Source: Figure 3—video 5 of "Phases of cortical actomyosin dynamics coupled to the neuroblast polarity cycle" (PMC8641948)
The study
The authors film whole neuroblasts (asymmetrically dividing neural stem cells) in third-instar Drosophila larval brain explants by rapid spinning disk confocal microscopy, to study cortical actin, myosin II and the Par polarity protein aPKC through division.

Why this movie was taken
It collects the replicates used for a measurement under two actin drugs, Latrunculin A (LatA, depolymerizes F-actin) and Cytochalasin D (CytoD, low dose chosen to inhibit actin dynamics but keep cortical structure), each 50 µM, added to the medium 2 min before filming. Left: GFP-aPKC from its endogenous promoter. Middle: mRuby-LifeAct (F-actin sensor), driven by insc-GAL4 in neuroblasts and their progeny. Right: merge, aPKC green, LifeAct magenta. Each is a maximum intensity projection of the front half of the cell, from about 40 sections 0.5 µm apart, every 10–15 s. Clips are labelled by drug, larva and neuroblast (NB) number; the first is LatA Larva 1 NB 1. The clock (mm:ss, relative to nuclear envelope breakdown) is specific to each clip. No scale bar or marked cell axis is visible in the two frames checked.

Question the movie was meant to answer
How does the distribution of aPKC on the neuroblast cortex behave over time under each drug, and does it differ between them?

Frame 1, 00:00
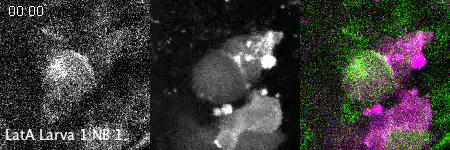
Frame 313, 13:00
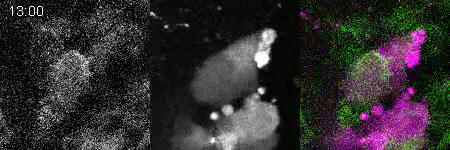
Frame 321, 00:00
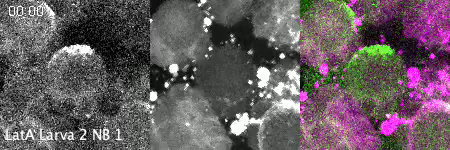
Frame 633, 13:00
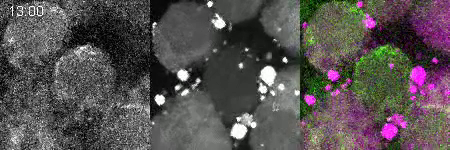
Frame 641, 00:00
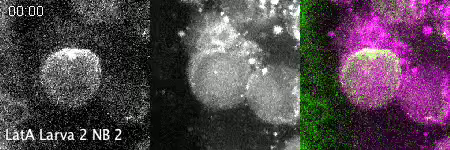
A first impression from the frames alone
A neighbour's sharp aPKC line outlasts its LifeAct edge by several minutes while the filmed cell's cap spreads. Seen: this cell starts with coincident LifeAct and aPKC along one edge. The LifeAct edge is gone by about 05:15, yet the aPKC line is still sharp there and remains visible at 10:15. Over the same interval and in the same drug bath, the filmed neuroblast's cap broadens around its membrane. Inference: losing visible F-actin is not sufficient to disperse aPKC in every cell. Cell-cycle state, clustering by Par-3/Bazooka, or anchoring at a cell contact may decide whether membrane aPKC is free to diffuse. LifeAct may miss a sparse network, and the actin was lost later here, so delay is an alternative.

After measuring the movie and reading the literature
Polarity line outlasts visible actin in neighbouring cell
In one fly brain bathed in an actin-destroying drug, a neighbouring cell's line of the polarity protein aPKC brightened as its visible actin edge vanished and then faded, which fits published reports that aPKC recruitment and clustered aPKC do not need actin.

What could not be tested comes first. No marker reports the neighbour's cell-cycle stage, membrane or Bazooka, and a search for a dark nucleus was inconclusive. The filmed cell has no LifeAct rim even at the start, so its actin loss cannot be timed against the neighbour's. The cell is cut by the frame. There is no independent repeat: one neighbour edge in one larva was measurable.

Neuroblasts gather aPKC at one pole as they enter mitosis. In the Latrunculin A clip Larva 2 NB 1, the first reader noticed a neighbour keeping a sharp aPKC line after its actin edge had gone, while the filmed cell's cap spread.

The line is there. LifeAct along that edge stands 88 units above its brighter flank at 0.7 min, 15 at 3.6 and about zero from 5 min. The aPKC line does not simply survive: it rises from 45 to 82 units at about 6 min and returns to 47 by 13 min, against 7-16 in blank interior. Its left part strengthens and holds; its right part rises, moves inward and loses more than half. Nearby beads stay sharp, though tilt is not excluded.

The contrast with the filmed cell weakens on measurement. That cell's basal rim does gain aPKC, but its cap is still at 58% of start at 13 min, while the neighbour ends at 57% of peak. In 3 of 3 LatA cells with a usable fit, all from this larva, the apical enrichment lasts to the end. In two it rises before dipping; in the filmed cell here it only falls. Two further clips gave unreliable fits and are not counted.

The best reading, inferred, is a cell entering mitosis that was still recruiting aPKC as the drug reached it. Simple delay may contribute. Hidden actin filaments remain possible. Special anchoring is not needed.

The principle is published. LaFoya and Prehoda 2021 found that aPKC patches at membrane domains last 38.7 min in the same drug dose, and even diffuse aPKC lasts 24.9 min. Oon and Prehoda 2019 found that apical recruitment does not need actin and that patches stay in place. The source paper says local enrichments remain after LatA and marks one in Figure 3B.

What is left is the near doubling of one line during actin loss, which sits awkwardly with Oon's report that patches stop growing after prophase treatment. One cropped cell cannot carry it. The observation is real but misdescribed. That losing visible actin does not at once disperse aPKC is supported here and already known; a difference between cells is not established.

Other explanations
1. Simple delay: actin is lost later here and aPKC disperses with the same lag. FOR: the ridge disappears between 2 and 5 min and the line wanes from about 6. AGAINST: does not explain the rise. UNTESTED: the filmed cell has no visible LifeAct rim even at 00:00, so its own actin loss cannot be timed and lags cannot be compared. Compatible with the best explanation; about 55% as a contributor.
2. Special anchoring at a contact or by Bazooka. FOR: the line lies on the border with a LifeAct-brighter cell. AGAINST: filmed caps persist too (3 of 3). UNTESTED: no marker. About 10%.
3. Tilt, rounding or movement in a projection whose depth was chosen for another cell. FOR: the right-hand peak moves about 5 px. AGAINST: line width is constant and beads stay sharp, though neither excludes tilt. About 20%.
4. Sparse F-actin below LifeAct detection. UNTESTED; ridge overshoot is only bounded at about 2 to -6 units for this edge. About 20% as a contributor.
5. Noise, saturation or display artefact. Rejected: checks.

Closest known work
Nearest: PMC8174105 (LaFoya and Prehoda 2021; passages opened). Same: in 50 µM LatA, aPKC patches at membrane domains remain 38.7 ± 6 min in all 21 neuroblasts, and diffuse aPKC falls below detection in 24.9 ± 10 min; both exceed 13 min. Differs: membrane marker present, discrete patches.
PMC6524966 (Oon and Prehoda 2019; LatA section opened). Same: asymmetric recruitment does not need actin, patches stay while non-patch aPKC spreads, metaphase caps dissociate only partly, and response is compared by cell-cycle stage. Differs: patches failed to grow further after prophase treatment, whereas this line brightens.
PMC5783611 (Hannaford 2018; passages opened): stage-dependent LatA response, but of Miranda; no such line in the passages read.
Left as new: only the near-doubling of one line as visible actin disappears, in one cell of unknown stage.

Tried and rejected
Polar profile of the neighbour from a fitted circle: arc too short, negative values; column-wise ridges used instead. Fixed-box cap values for all LatA clips were superseded by tracked fits, and those for Larva 1 NB 1 and Larva 3 NB 1 were withdrawn as evidence because the fits failed. A blank-area aPKC control rose from 65 to 98, but the filmed cell drifts into that box, so it is uninformative. The dark-nucleus test is inconclusive. The second neighbour edge in the NB 2 clip is too weak, -2 to 19. Whether the neighbour is the Larva 2 NB 2 cell was judged only by eye.

